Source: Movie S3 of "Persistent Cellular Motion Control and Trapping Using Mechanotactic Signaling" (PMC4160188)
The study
The authors place vegetative wild-type Dictyostelium discoideum AX2 amoebae on the hydrophobic plastic floor of a microfluidic channel, apply weak fluid shear stress with a syringe pump that can reverse the flow within about one second, and track cell position.

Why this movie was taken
It is one of three examples in which a pre-planned flow programme, with steady and rapidly alternating periods, is applied to cells. Phase contrast, no fluorescent marker; extracellular calcium 3 mM. Bottom: the filmed cell, with a red arrow for flow direction, a clock in seconds (0 to 2793 s) and a 50 µm scale bar. Top, left to right, against time: the course the authors wanted (x, µm), the imposed shear stress (Pa, sign giving direction, about 0.18 Pa in size), and the measured cell displacement along x (µm). Coloured circles mark the current time; vertical lines in the left and right plots mark changes in the programme.

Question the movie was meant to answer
How does the position of a single cell change over time under the imposed flow programme, and how does it compare with the intended course?

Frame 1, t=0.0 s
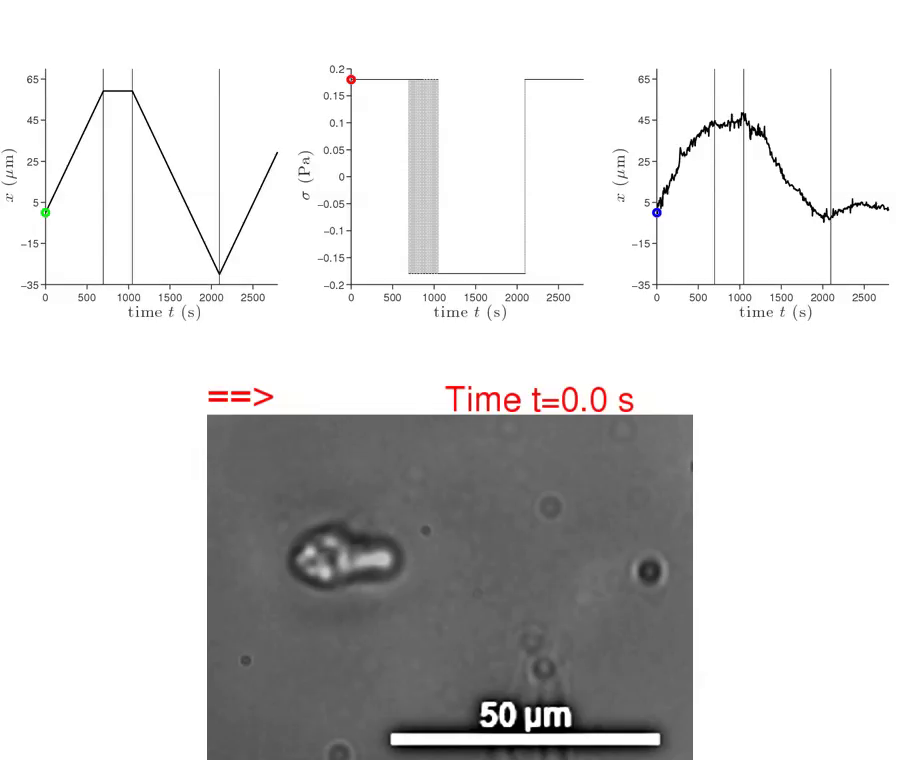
This is one growing-stage Dictyostelium amoeba, a wall-less cell that crawls over the plastic channel floor. In such cells, branched actin pushes out a pseudopod at the front, temporary contacts give it grip, and myosin II contracts the rear and sides to bring the body along. Left alone, vegetative cells wander, because the site of the next pseudopod changes often.

The flow supplies a mechanical direction cue. At 0.18 Pa, the drag on a cell this size should be only tens of piconewtons, probably too little to drag an attached cell, so directed travel would suggest that the cell senses the stress and biases its own motility. In other studies, external calcium matters for this response, and 3 mM is present here. Steady flow, rapid alternation and reversal will test whether the cue can steer the cell, hold it in place and turn it round.

At time zero, shear is positive and displacement is zero. The cell is already elongated along the flow, about 20 µm long, with a broad granular body upstream, probably packed with vesicles and vacuoles, and a smoother, narrower lobe downstream. That lobe is plausibly a leading pseudopod, but one frame shows neither its growth nor whether the flow induced this polarity.

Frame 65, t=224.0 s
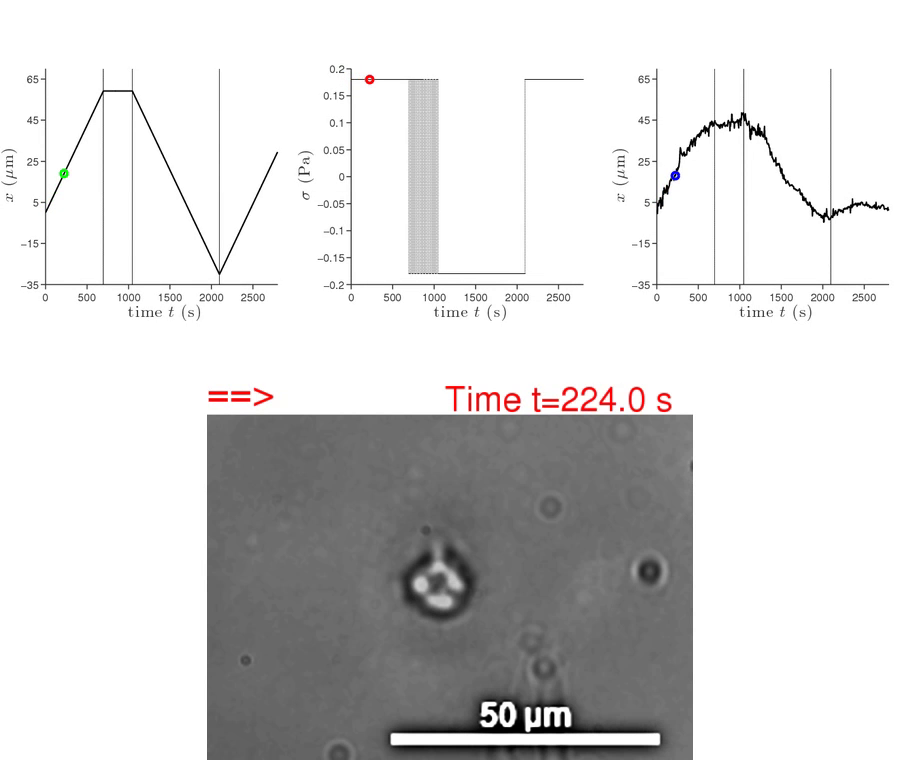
The cell is travelling downstream in repeated cycles of stretching and rounding up, gaining about 18 µm in 224 s (roughly 5 µm/min), almost exactly the intended course. Its downstream lobes behave like short-lived pseudopods that keep changing side. The first shortens by 28 s, a second reaches obliquely downstream at 35 to 49 s, and while that one withdraws the rear comes up by about 11 µm. By 77 to 91 s a third, slender lobe points obliquely downstream from the opposite flank, stretching the cell to about 25 µm, and by 105 s it too is gone. After a small lobe at 119 to 126 s the cell is compact until about 154 s, sends a lobe straight downstream by 182 s, and is round again at 224 s with a thin process pointing across the flow, perhaps a filopodium or retraction fibre.

Actin-driven extension alternating with myosin II contraction probably underlies this cycle. The downstream-facing lobes on alternating flanks suggest that shear biases which protrusions succeed rather than locking one front in place. Renewed protrusion favours crawling over simple dragging, although the compact cell also advances, so some passive sliding remains possible.

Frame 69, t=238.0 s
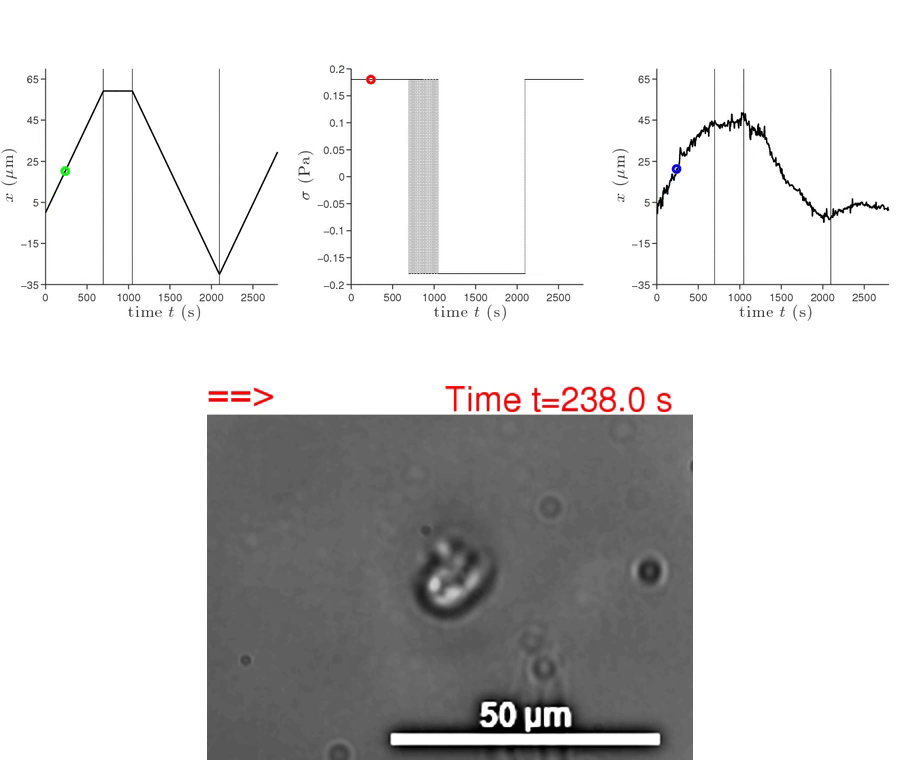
The rounded cell is starting another extension, and it begins across the flow before turning downstream. By 231 s, the side that carried the thin process has swelled into a broad lobe while the granular body has moved only about 1 µm. By 238 s, the cell is stretched obliquely, with a wide downstream flank. This makes a retraction fibre less likely as the earlier reading of that process, since it appeared where the new lobe formed.

The downstream edge advances about 3.5 µm in 14 s, and the upstream edge follows by nearly as much, about 2.5 to 3 µm. The edges alone therefore do not separate crawling from some sliding; the growth of a new lobe on one side is the better sign that the cell is pushing out its own front. Branched actin is probably extending the lobe, with the rear released almost at once. The flow may favour growth on the lobe's downstream side, though one event cannot show this. Tracked displacement rises to about 21 µm, slightly ahead of plan, partly because the outline changed shape.

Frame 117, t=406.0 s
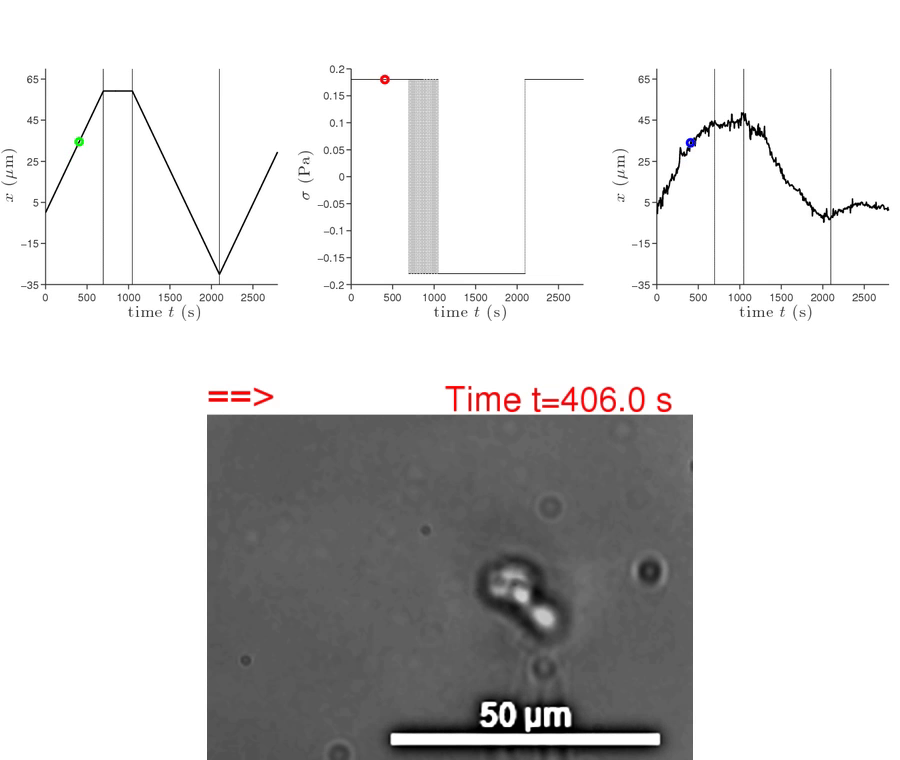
The cell keeps moving downstream, but in bursts separated by a stall, which suggests that the shear biases a self-driven motility cycle rather than pushing the cell steadily. By 266 to 273 s it is stretched across the flow. That crosswise lobe is not lost: by 280 s it has turned obliquely downstream and lengthened, so the front jumps about 10 µm in 7 s and the rear about 3, the fastest advance so far. Such a jump may draw on internal pressure or lost grip as well as actin assembly. By 301 s the lobe has mostly been pulled in, with about 5 µm of rear advance kept.

Through 350 s the downstream edge retracts further while the upstream edge stays put, so the increasingly compact cell holds its ground for nearly a minute under unchanged shear. That weakens simple sliding and implies that its adhesions resist the drag.

From 364 s a slender new pseudopod grows straight downstream, stretching the cell to about 26 µm at 385 s while the rear hardly moves. By 399 s it has shrunk to a stub and another lobe has started beside it; by 406 s this rival is the only one, pointing obliquely to the flow. Displacement reaches about 34 µm, still close to plan because the bursts and the stall average out.

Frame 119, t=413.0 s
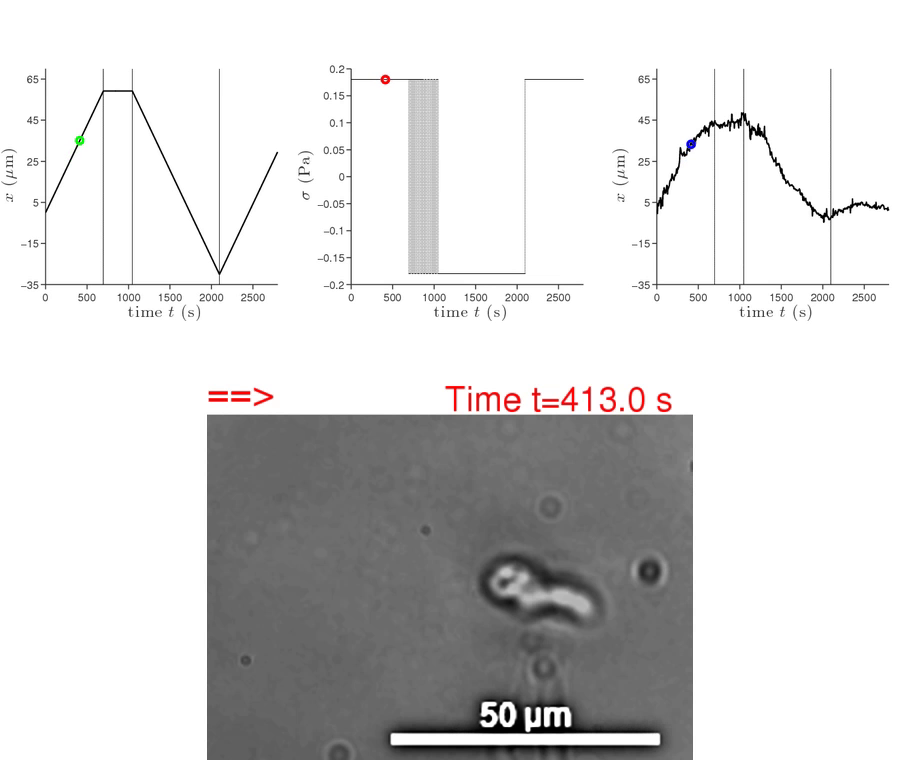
The cell is extending again, turning its oblique lobe toward the flow while the granular rear stays anchored. In 7 s the downstream edge advances about 6 µm, whereas the upstream edge barely moves, so the cell is now about 23 µm long with a narrow neck between body and front. The lobe has lengthened by roughly 4 µm and its tip has turned into closer line with the flow; the flank that faced across the flow has been withdrawn.

New actin assembly on the lobe's downstream side, with retraction on the opposite flank, could produce this steering. The flow might also have swung a weakly attached lobe, but drag alone does not easily explain its added length. The advance is quick for a pseudopod, so internal pressure may help push cytoplasm forward.

Tracked displacement dips slightly to about 33 µm despite the advancing front, whereas the centre of the cell's outline moves about 3 µm downstream. Here the track missed a protrusion, although it registered the jump at 280 s, so single readings need to be checked against the outline.

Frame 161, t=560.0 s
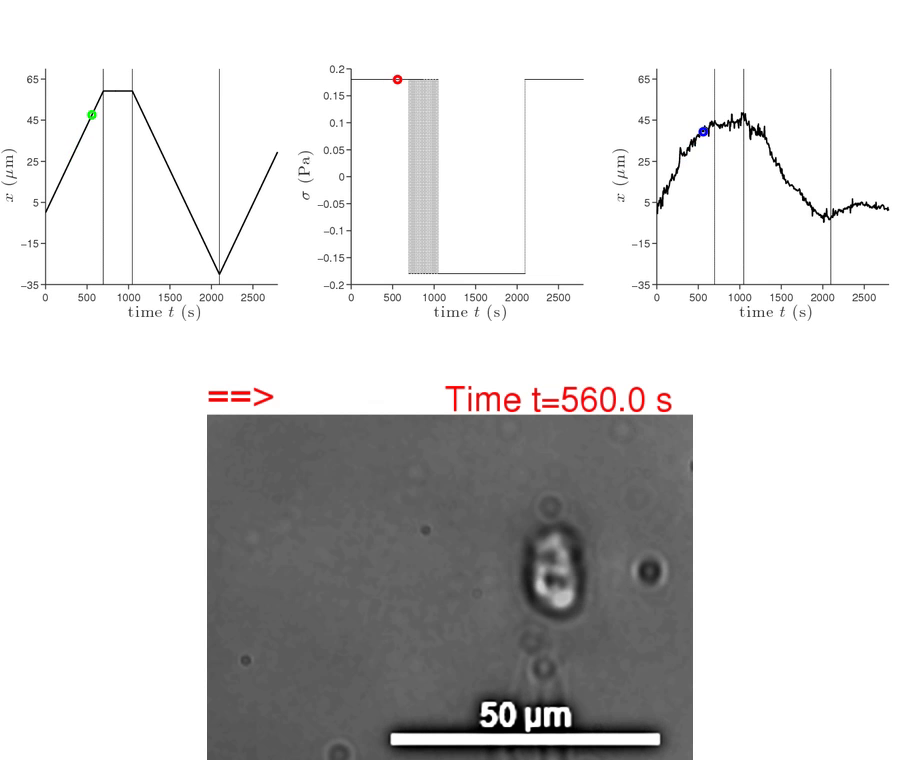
The cell still heads downstream but falls behind: at constant shear it gains only about 6 µm in 147 s, about half the planned rate, and trails the intended course by roughly 8 µm. The long lobe was no lasting advance, because by 434 s it has pulled back about 9 to 10 µm while the rear moved only 1 to 2 µm. Weak grip at the lobe and cortical myosin II contraction could explain the withdrawal.

The later fronts are shorter and also fail. After a compact pause at 483 to 490 s, one prong grows obliquely downstream at 504 s and a second joins it by 511 s, giving a forked front. Both are withdrawn and the cell is round by 525 s, so neither prong won. A fresh single lobe then points downstream from 532 to 546 s before it too is drawn in. The fork fits competing pseudopods, though a macropinocytic cup seen in profile, common in AX2, could look similar. The rear creeps forward throughout, so the body gains ground by small steps.

By 560 s the cell stretches about 17 to 19 µm across the flow. Thus shear still biases direction, but does not set speed or fix a front.

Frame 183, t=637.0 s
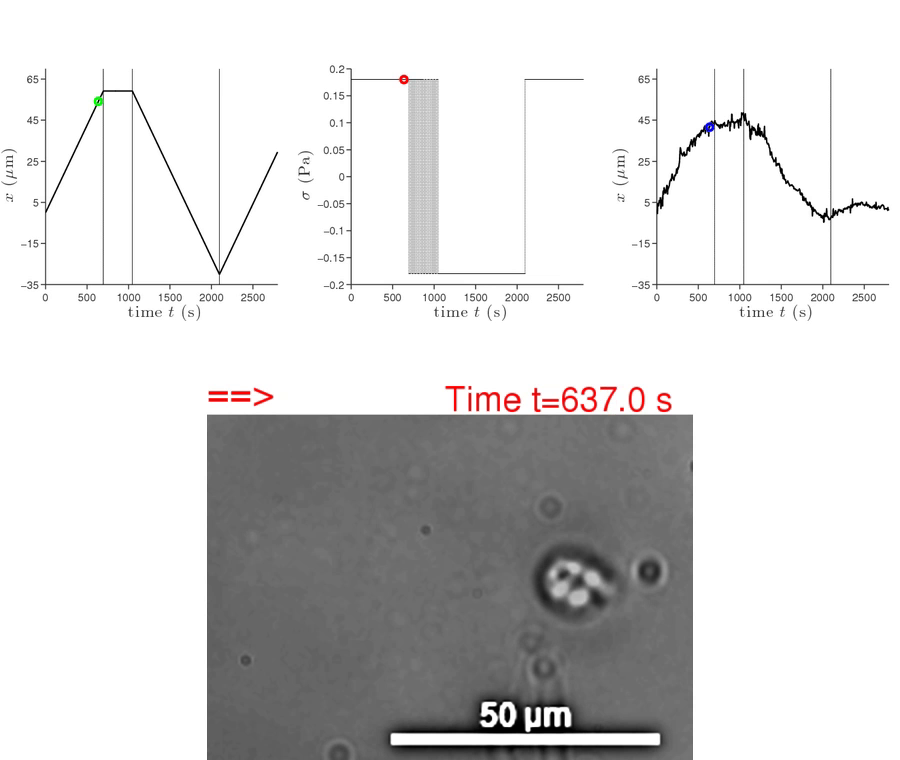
The cell keeps making pseudopods but converts little of that work into travel. It gains only about 2 to 3 µm in 77 s, against roughly 6.5 µm planned, and now trails by about 12 µm. Since the shear is unchanged, the slowdown must come from the cell or its grip on the floor: perhaps partial adaptation, firmer rear adhesion, or simply an unproductive run of protrusions.

By 574 s the crosswise stretch has been drawn in. By 588 s a narrow lobe points obliquely downstream, but by 602 s it has collapsed, leaving a thin process on that flank, probably a remnant of the lobe. The cell then stays compact, with its upstream edge shifting only 1 to 2 µm, so rear retraction does not consolidate the attempt. At 637 s a short, blunt lobe has formed downstream.

Fronts are thus still replaced within tens of seconds, and a downstream heading does not guarantee success: the shear bias is weak.

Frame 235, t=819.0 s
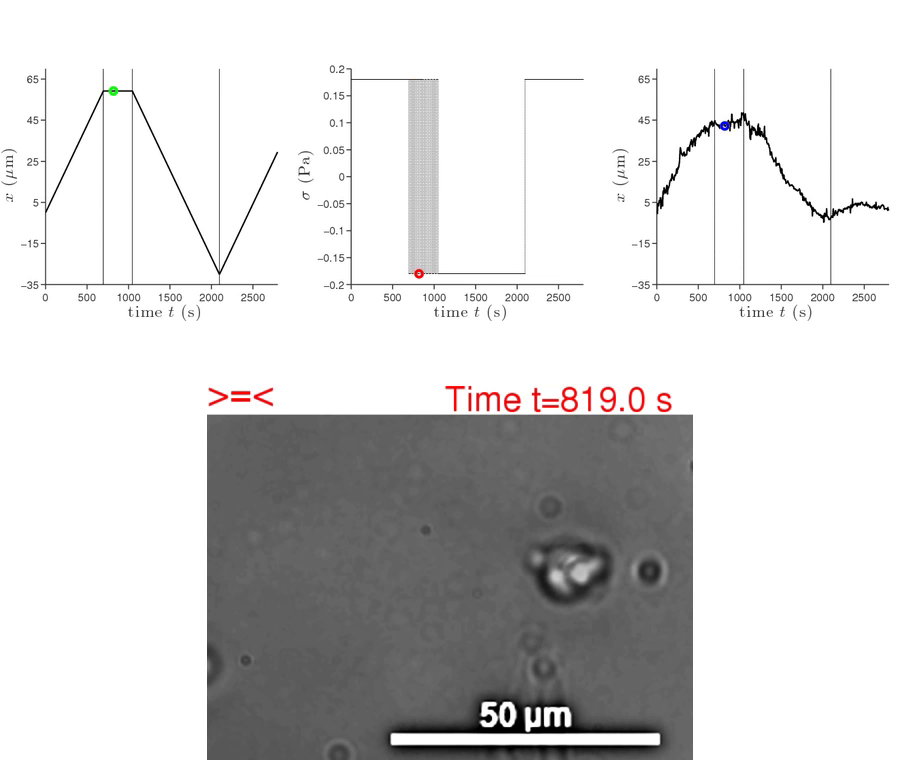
The cell now stays put under alternating shear, which reverses about every 14 s, while its protrusions lose their common heading. Just before the switch, steady flow still accompanied one more downstream pseudopod: it grew from 658 s, extended the front by about 4 µm, and by 672 to 679 s reached a round object stuck to the floor. No uptake followed, and by 693 s the cell was round, the rear having crept up about 2 µm.

Downstream-facing protrusions do not stop at once: a small oblique process is present at 700 to 707 s and a pointed corner on the same flank at 728 to 742 s. By 749 to 756 s the cell instead points bluntly toward the former upstream side. A knob stands obliquely on that side at 784 to 798 s, and a similar one at 812 to 819 s, each possibly a new pseudopod, a bleb or a retraction remnant.

Displacement slips from about 45 to 42 µm, so the hold fits the plan although the cell sits some 17 µm short. Motility has not shut off. The lobes here last about 15 to 30 s, as long as one or two flow phases, so opposing cues probably cancel before a front can carry the body. However, travel had already nearly stalled under steady flow, so the hold alone does not prove this; protrusion toward the former upstream side is the stronger hint.

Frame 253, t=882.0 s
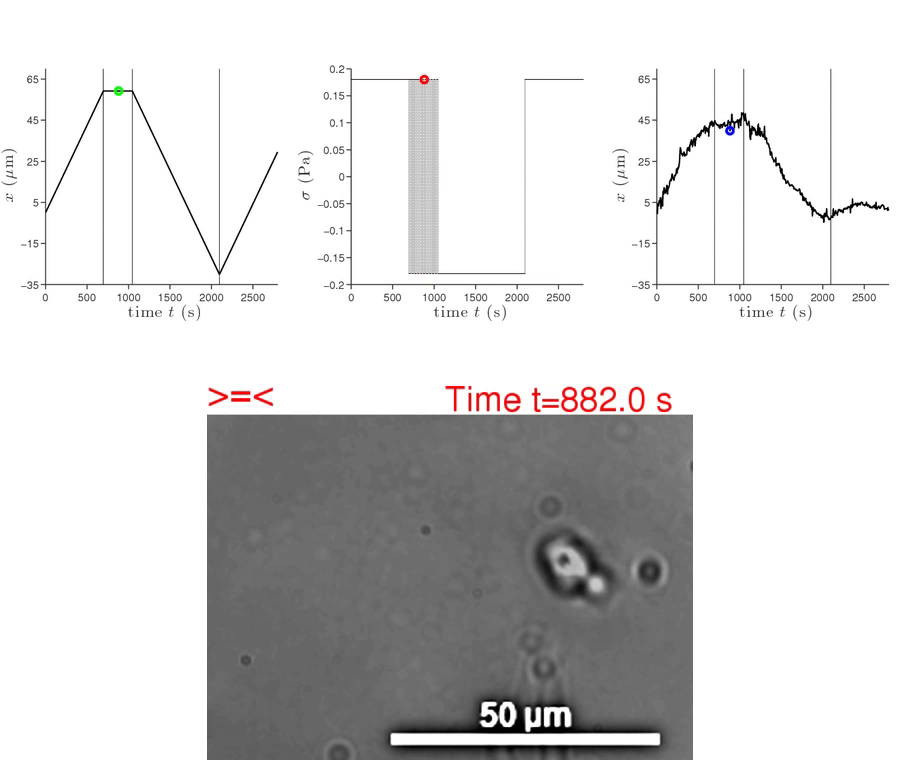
The cell stays in place because it keeps replacing its protrusions, and no side holds the lead long enough to move the body. The knob facing the former upstream side shrinks by 826 s and is gone by 840 s, leaving a compact, nearly round cell about 13 µm across, so it never became a productive front. By 861 s the cell has lengthened slightly along the flow axis, and by 868 s a new rounded knob, about 3 to 4 µm wide, has appeared obliquely on the former downstream side. It is still there at 882 s, with the body now narrowed toward it.

Its appearance within about 7 s and its round shape would suit a pressure-driven bleb, but a small actin-driven pseudopod is equally possible. Both sides therefore continue to produce protrusions in turn, as expected if alternating cues cancel. Displacement rises to roughly 44 µm, then dips to about 40 µm at the end; the outline stays within 2 to 3 µm, so the dip is mostly a change of shape or contrast rather than travel.

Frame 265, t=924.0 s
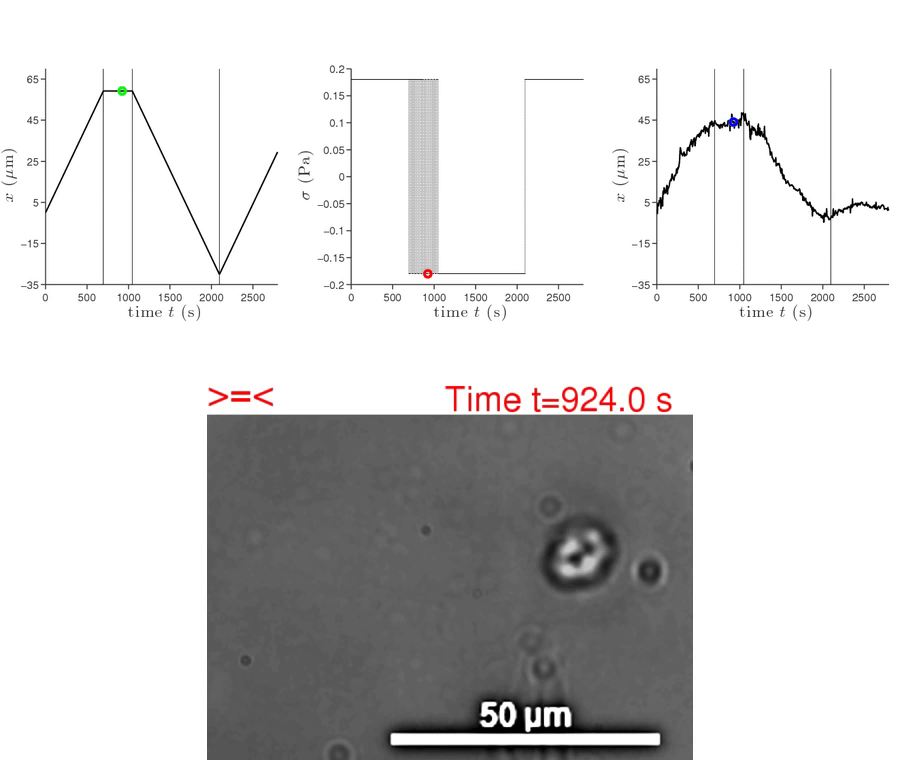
The cell stays in place but keeps its cortex active, and its protrusive effort now turns across the flow, where alternating shear favours neither side. The knob on the former downstream side thins into a short tapering process at 889 s and is gone by 896 s, so it was another failed front; a lifetime of roughly 20 to 25 s fits either a bleb or a small pseudopod, though the tapering end favours a pseudopod or its retraction remnant.

By 896 s a narrow process has formed across the flow, and by 903 s the cell is drawn out that way. At 910 to 917 s a thin, faint sheet borders that flank, probably an actin-rich ruffle or lamella; a macropinocytic cup is also plausible. By 924 s it is withdrawn and the cell is round, about 13 µm across.

The body shifts only 1 to 2 µm along the flow. Tracked displacement jumps from 40 to 48 µm and settles near 44 µm, but the outline does not follow that peak, so it probably reflects changing internal contrast rather than travel.

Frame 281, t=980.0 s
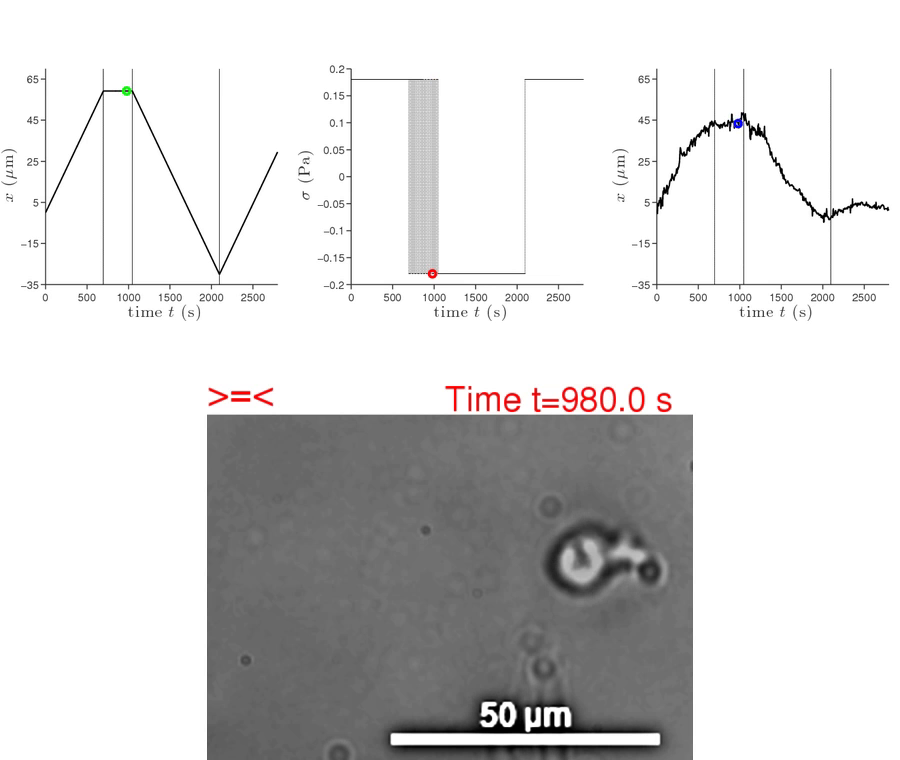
The cell still holds its place under alternating shear, but from its former downstream side it has reached out again to the small stuck object that a lobe touched at 672 to 679 s. That side first flattens by 938 s and bears a small downward spur to 952 s, perhaps from ruffling or a shallow macropinocytic cup, before the cell becomes compact again at 966 s. By 973 s a narrow protrusion about 6 µm long has appeared, and by 980 s its forked, irregular tip appears to touch the object. Growth within 7 s suggests fast actin assembly, perhaps helped by internal pressure.

The object stays put throughout, so it is probably stuck to the floor. Vegetative *Dictyostelium* are phagocytes, so this could be the start of particle capture, but no cup surrounds it and contact may be chance, since a cell resting a few micrometres away will often reach it. The opposite edge barely moves and displacement remains near 44 µm, so this is probing rather than travel. Local contact could now compete with the cancelled flow cues.

